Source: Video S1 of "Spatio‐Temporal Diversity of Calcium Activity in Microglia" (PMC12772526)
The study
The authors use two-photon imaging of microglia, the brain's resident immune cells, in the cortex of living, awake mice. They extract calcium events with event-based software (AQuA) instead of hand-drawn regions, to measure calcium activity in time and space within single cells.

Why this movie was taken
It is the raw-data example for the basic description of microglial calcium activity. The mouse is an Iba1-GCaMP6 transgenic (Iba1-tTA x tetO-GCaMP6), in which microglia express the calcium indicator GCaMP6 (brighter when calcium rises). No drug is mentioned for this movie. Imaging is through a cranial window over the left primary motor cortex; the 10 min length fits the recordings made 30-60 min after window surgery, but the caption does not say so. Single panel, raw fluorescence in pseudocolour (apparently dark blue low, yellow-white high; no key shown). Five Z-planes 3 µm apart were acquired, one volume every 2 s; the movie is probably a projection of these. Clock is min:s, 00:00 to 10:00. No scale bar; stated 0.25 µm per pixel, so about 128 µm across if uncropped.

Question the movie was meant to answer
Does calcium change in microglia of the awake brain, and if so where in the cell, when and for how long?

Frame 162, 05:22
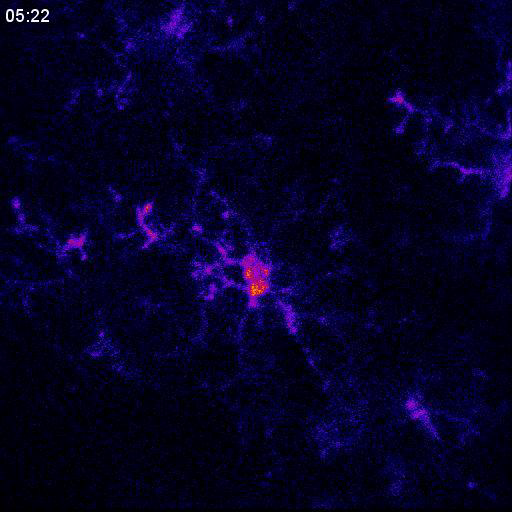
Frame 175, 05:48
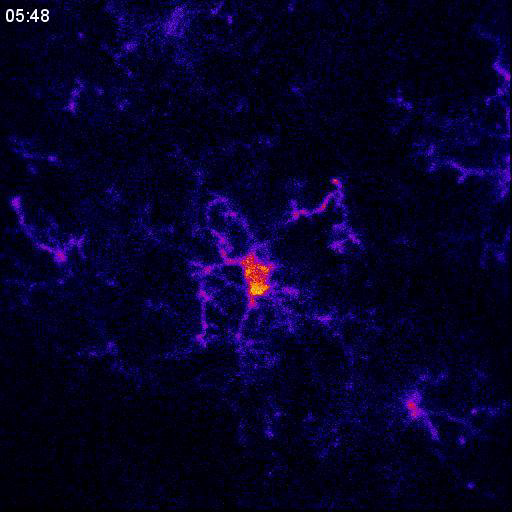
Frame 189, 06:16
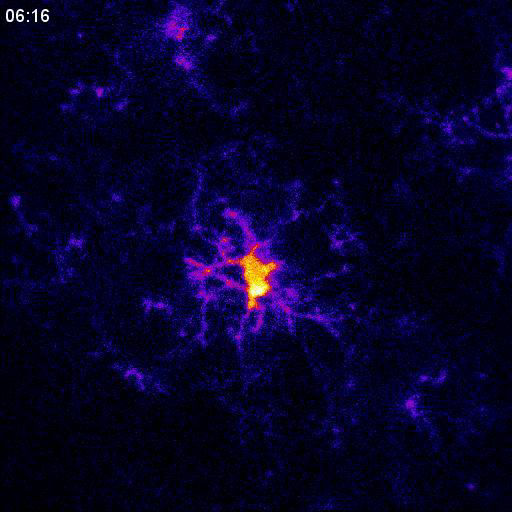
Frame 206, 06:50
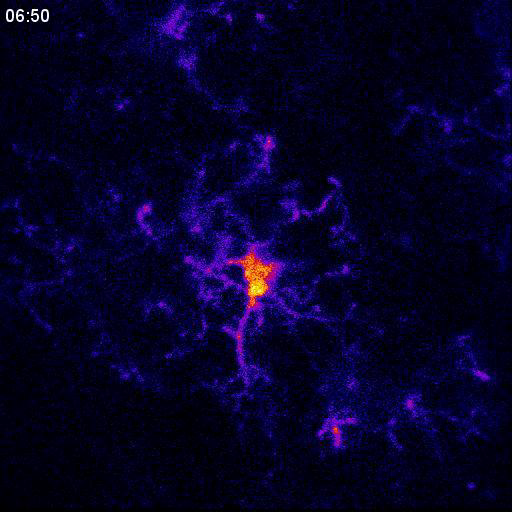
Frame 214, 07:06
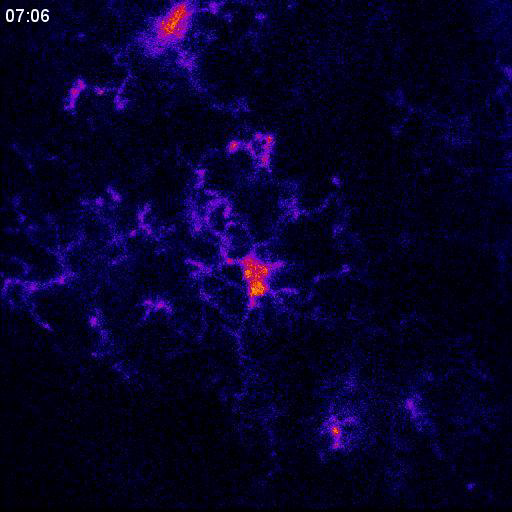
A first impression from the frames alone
The soma outline changes from compact to star-shaped as a short projection appears and stays. Seen: at 00:00, when the soma is very bright, its upper-right side has only weak fuzz. A corner becomes visible by about 05:42-05:48 and is distinct by 06:16-06:34. It reaches roughly 4-6 µm at 07:06-07:24 and can still be seen when somatic signal is low (07:56-08:16, 10:00). High calcium alone should have shown it at 00:00 and 02:50, so indicator brightness is a poor explanation. Inference: a process base may be emerging or thickening, or the soma may be changing shape, around the 05:30-06:50 calcium bout. The notes credited nearly all flicker to calcium and did not consider this. A small depth or angle shift that brings an existing process into the projected volume is the main alternative.

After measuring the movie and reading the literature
A stubby arm grows from a microglial body
In one mouse microglial cell, one corner of the cell body extended over about four minutes into a thick, bent arm up to about 4 µm longer than before, near a faint older branch that faded; this looks like ordinary branch remodelling, though it was seen only once and without a structural marker.

Microglia in healthy cortex constantly extend and withdraw their branches. The limits come first: this is one event, in 1 of 3 cell bodies measured, in one recording without a structural marker or time-resolved single planes. Cause cannot be tested.

Within those limits the change is real in the pixels. One corner of the cell body is blunt early and carries a thick, slightly bent arm late. At matched soma brightness the length from the soma centre is 16-19 px early and 26-28 px late in 4 of 4 brightness bins. Of 24 directions, only the upper-right one has a large, fully separated gain (+10 px, 2.5 µm); 17 move 1.5 px or less. Among 124 tiles around the soma the three largest relative gains all lie on the arm, though two tiles elsewhere also exceed twofold.

Some measurements are less clean. Length correlates 0.46 with soma brightness; at a lower threshold early lengths briefly match the final one; a diffuse patch below rose 1.79-fold. The arm shortens by the end.

Timing is earlier than first reported: a small corner from about 03:42-04:08, the base above its early range from 05:18, tip advance near 0.8 µm/min.

The main rival is a small movement in depth, since the movie is a mean Z-projection. Depth controls are mixed: a deep limb is unchanged, another deep one falls 16%, a shallow hook falls 23%, and the soma's upper/lower ratio rises from 0.59 to 0.65. No single depth direction explains this, but a sub-plane shift remains possible. A shift would not easily move and bend one tip alone.

Fig S5 shows the same cell in five planes, the arm's tip sharp at -6 and -9 µm. Its stability map draws, here, a stable base, a distal piece seen only at 0-2 min and a small piece only at 8-10 min. The movie agrees that a faint longer process lay near this line and largely faded after frame 140. So remodelling of an existing process base fits better than birth from bare soma; that both are one structure is inference.

A calcium trigger is not supported: fastest growth overlaps one bout, but earlier bouts produced none and the last ended in shortening.

Appearance and lengthening of primary processes in awake mice is already scored in PMC6513965, and outgrowth with calcium in PMC7402678. What is left is a finer time course of one ordinary event, and a caution that a 10-minute map can call a base stable while its brightness and thickness change.

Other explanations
1. Small depth or tilt shift, or the process itself moving in depth (about 14%). FOR: a faint process was on this line and appears in the end plane of Fig S5; the movie is a mean projection; some depth controls moved: shallow hook/soma 0.120 to 0.092 (-23%), deep left limb 0.477 to 0.403 (-16%), soma upper/lower 0.59 to 0.65. AGAINST: deep top limb is unchanged (0.136 vs 0.138), and the deep left limb fell instead of rising, so the changes do not follow one direction of depth; the controls themselves carry calcium signal. The focus index is flat (0.515-0.562), median tile ratio is 0.95, and one tip advances and bends while 17 of 24 soma directions hold still. A sub-plane shift is not fully excluded.

2. Local calcium or indicator brightness (about 5%). FOR: r=0.46 with soma brightness; AQuA marked local events in the middle of this line at frames 128-136 and 221-223; faint process already dimly visible at 00:00, which weakens the first reader's argument that high calcium should have shown it. AGAINST: matched-brightness comparison; persistence of about 4.5 min against reported process events of at most about 74 s after outlier removal.

3. Registration, splicing or display artefact (about 1%). AGAINST: no duplicate frames, drift at most 0.25 px, same shape in grey Video S2.

4. Wholly new process from bare soma: a variant of the structural reading, not favoured because of the faint predecessor and the 'stable' base in Fig S5.

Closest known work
Nearest opened: PMC6513965 (passages). Two-photon microglia in awake and anaesthetised mice; primary processes originating from the soma are classed as disappear, decrease, no change, increase or appear over 30 min. Same: turnover and lengthening of soma-borne processes in awake cortex. Different: two time points, no calcium imaging.

PMC7402678 (opened in passages): awake GCaMP microglia; new outgrowth, mainly sub-branchlets under isoflurane, has the largest calcium signals. Different: outgrowth from main processes under anaesthesia, not a soma-base event in an undisturbed awake mouse.

PMC12772526 (source, opened): same cell; Fig S5 marks unstable parts including this spot.

PMC13365027 (opened in passages): soma mobility in aged microglia in slices; different phenomenon.

PMC6386999, PMC4424843 (listing only). Nimmerjahn 2005 and Davalos 2005 (cited by the source, not opened).

Left as new: only a 2 s-resolution time course of one base thickening in one cell, without known cause.

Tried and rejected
Drift and splicing: none found. Focus index: flat. Depth controls: mixed, no consistent direction. Other somata: measured with the same 24-direction test; 0 of 2 showed a fully separated gain over 3 px, though the lower-right one has overlapping gains of 6.5 and 4.0 px at 315° and 330° and the upper-left one a 5.2 px loss at 195°. Calcium bout as trigger: rejected as unsupported, since bouts also occur without growth and one ends in shortening. 'Entirely new process': not favoured after finding the faint predecessor and Fig S5. My earlier statement that three control processes changed by 6% or less was a selected set; the 124-tile control replaces it.

